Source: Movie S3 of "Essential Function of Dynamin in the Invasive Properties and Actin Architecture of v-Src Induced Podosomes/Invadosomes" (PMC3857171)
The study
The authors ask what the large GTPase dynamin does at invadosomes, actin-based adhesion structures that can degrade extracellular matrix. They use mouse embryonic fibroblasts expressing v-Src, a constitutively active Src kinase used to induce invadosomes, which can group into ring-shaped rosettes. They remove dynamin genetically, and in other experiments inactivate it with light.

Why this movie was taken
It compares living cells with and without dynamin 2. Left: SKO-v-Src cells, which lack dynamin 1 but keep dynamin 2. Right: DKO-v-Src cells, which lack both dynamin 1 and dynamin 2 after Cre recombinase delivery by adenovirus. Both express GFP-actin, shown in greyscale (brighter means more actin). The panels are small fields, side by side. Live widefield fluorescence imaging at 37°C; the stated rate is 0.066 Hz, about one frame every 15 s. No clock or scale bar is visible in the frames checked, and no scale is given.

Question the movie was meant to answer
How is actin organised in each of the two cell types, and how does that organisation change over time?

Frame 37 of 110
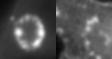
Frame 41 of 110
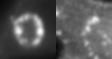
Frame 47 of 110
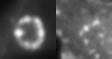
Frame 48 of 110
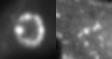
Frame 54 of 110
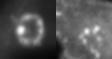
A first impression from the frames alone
Puncta without dynamins 1 and 2 repeatedly outline a loose, broken ring. Seen: around frames 37-44 the bar, middle punctum, tail and lower puncta form an arc, and separate puncta lie where the other side of a ring would be. A second partial arc forms at frames 78-88 from the bar, short curve and lower streak. By eye, these outlines approach the size of the SKO rosette, if the panels share a scale. Inference: ring geometry may be specified without dynamins 1 and 2, with stable lateral linking of units failing. Chance alignment of a few spots is the main alternative.

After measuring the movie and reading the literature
Broken-ring look of dynamin-less actin spots fits chance
In the one filmed cell without dynamins 1 and 2, a few long-lived actin spots twice look like a broken ring, but the same spots placed at random look just as ring-like, so this movie gives no evidence that ring geometry survives without dynamin.

Three tests this claim needs cannot be run here: more dynamin-null fields, an invadosome marker, and re-expression of dynamin. The one that can, randomised positions, came out against it. Everything below concerns one field of one cell.

Fibroblasts carrying active Src build rings of actin called rosettes. The right half of this movie shows a cell that should lack dynamins 1 and 2 and makes only scattered actin spots. The first reader saw the spots twice outline a loose ring, and suggested that ring geometry survives without dynamin while the joining of units fails.

The outlines can be seen. Around frames 35-46 a bar, a middle spot, a tail and lower spots make an arc, with one or two spots opposite. Around frames 75-88 the bar, a curve and a streak make a smaller loop. Fitted radii are 7-12 px; the rosette in the left panel goes from about 14 to 9 px, but a shared scale is not stated.

Neither of the two outlines beats chance. When I moved and rotated each spot's whole track at random, the early arc was ordinary (p 0.75-0.80), the later loop unremarkable (p 0.20-0.26), and the movie's best score was matched in over 80% of runs. Against this, frames 71-83 are borderline (p about 0.055, chosen after looking), and some single-frame tests gave low p. The best sustained window, chosen the same way in the random runs, is ordinary (p 0.37-0.49). The score finds nearly complete broken rings (planted seven of eight: 92%) but misses gappy ones (six of eight: 25%; fewer: none), and misses many heavily thresholded control rings.

'Repeatedly' is too strong: tracks of several spots run through both periods. It is one constellation changing shape, and it later breaks up.

None of four other movies opened shows actin in an unrescued dynamin-null cell, so replication is not testable.

The paper cites this movie for the near absence of invadosomes and describes the remaining spots as partly arrested clathrin pits. Its fixed null cells show scattered spots. A broken actin ring does appear with a partly rescuing mutant, and arcs for some minutes after dynamin is inactivated by light. Paxillin-labelled rings disperse within minutes, against a durable template. That units and rosettes are separable is already known: FAK is needed for rosettes but not dots.

Conclusion (inference): chance alignment of long-lived spots, about 80% likely. Spot identity and cause are untested; a preserved template stays possible but unsupported.

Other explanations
1. A ring template persists without dynamins 1 and 2 but lateral linking fails (about 6%). For: loop size close to the SKO ring if the scale is shared; frames 71-83 borderline. Against; no marker; the paxillin ring in Movie S4 (1 cell) loses its outline within minutes of dynamin 2 photo-inactivation, and about 79% of cells are disorganised within 7 min (read from the bars of Fig S4).

2. Weak local clustering or chaining of spots unrelated to rosettes, such as grouped clathrin structures (about 11%). For: chains and bars visible; single-frame p rises when spots are kept to the occupied area. Against: no clathrin channel, and not tested separately.

3. Residual dynamin 2 in an incompletely recombined cell making a failed rosette (about 3%). For: faint dynamin 2 band at day 4 and 2-3% of DKO cells still with invadosomes. Against: no ring forms; this cell's level is unknown.

4. Processing or display artefact (below 1%): the spots persist over many non-identical frames.

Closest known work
Nearest: PMC3857171 (source, opened). Same: DKO-v-Src actin spots replace rosettes; incomplete ring with K688A; transient arcs after photo-inactivation. Differs: no claim or test that spots in unrescued DKO cells keep a ring layout. What is left as new: only that untested idea; this movie does not support it.

PMC5765046 (opened, passages): Src-fibroblast rosettes of 5-20 um; states FAK is dispensable for podosome dots but required for rosettes, so units and superstructure are already separable. Differs: fission versus de novo assembly; no passage on dynamin was returned.

PMC9560619 (opened, passages): podosome rosettes patterned by Cdc42-type reaction-diffusion models. Differs: phagocytosis on IgG discs, no dynamin loss.

PMC5511353 (abstract only): flat clathrin lattices associate with actin; background for an endocytic origin of the spots.

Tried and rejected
The first test (circles through detected spots) used a low threshold that picked up faint specks, so it is weak. Blob masks moved and rotated frame by frame ignored autocorrelation, so I added whole-track surrogates and a planted-ring power check.
I considered the low-p run at frames 47-79 as a finding and rejected it: with tracks kept whole, the best sustained window is ordinary (p 0.37-0.49), though frames 71-83 alone stay borderline.
Movies S2, S4, S7 and S8 have dynamin present or photo-inactivated, or other markers, and cannot replicate it.
Not possible here: other DKO live fields, co-imaging of Tks5, cortactin or integrin, re-expression.

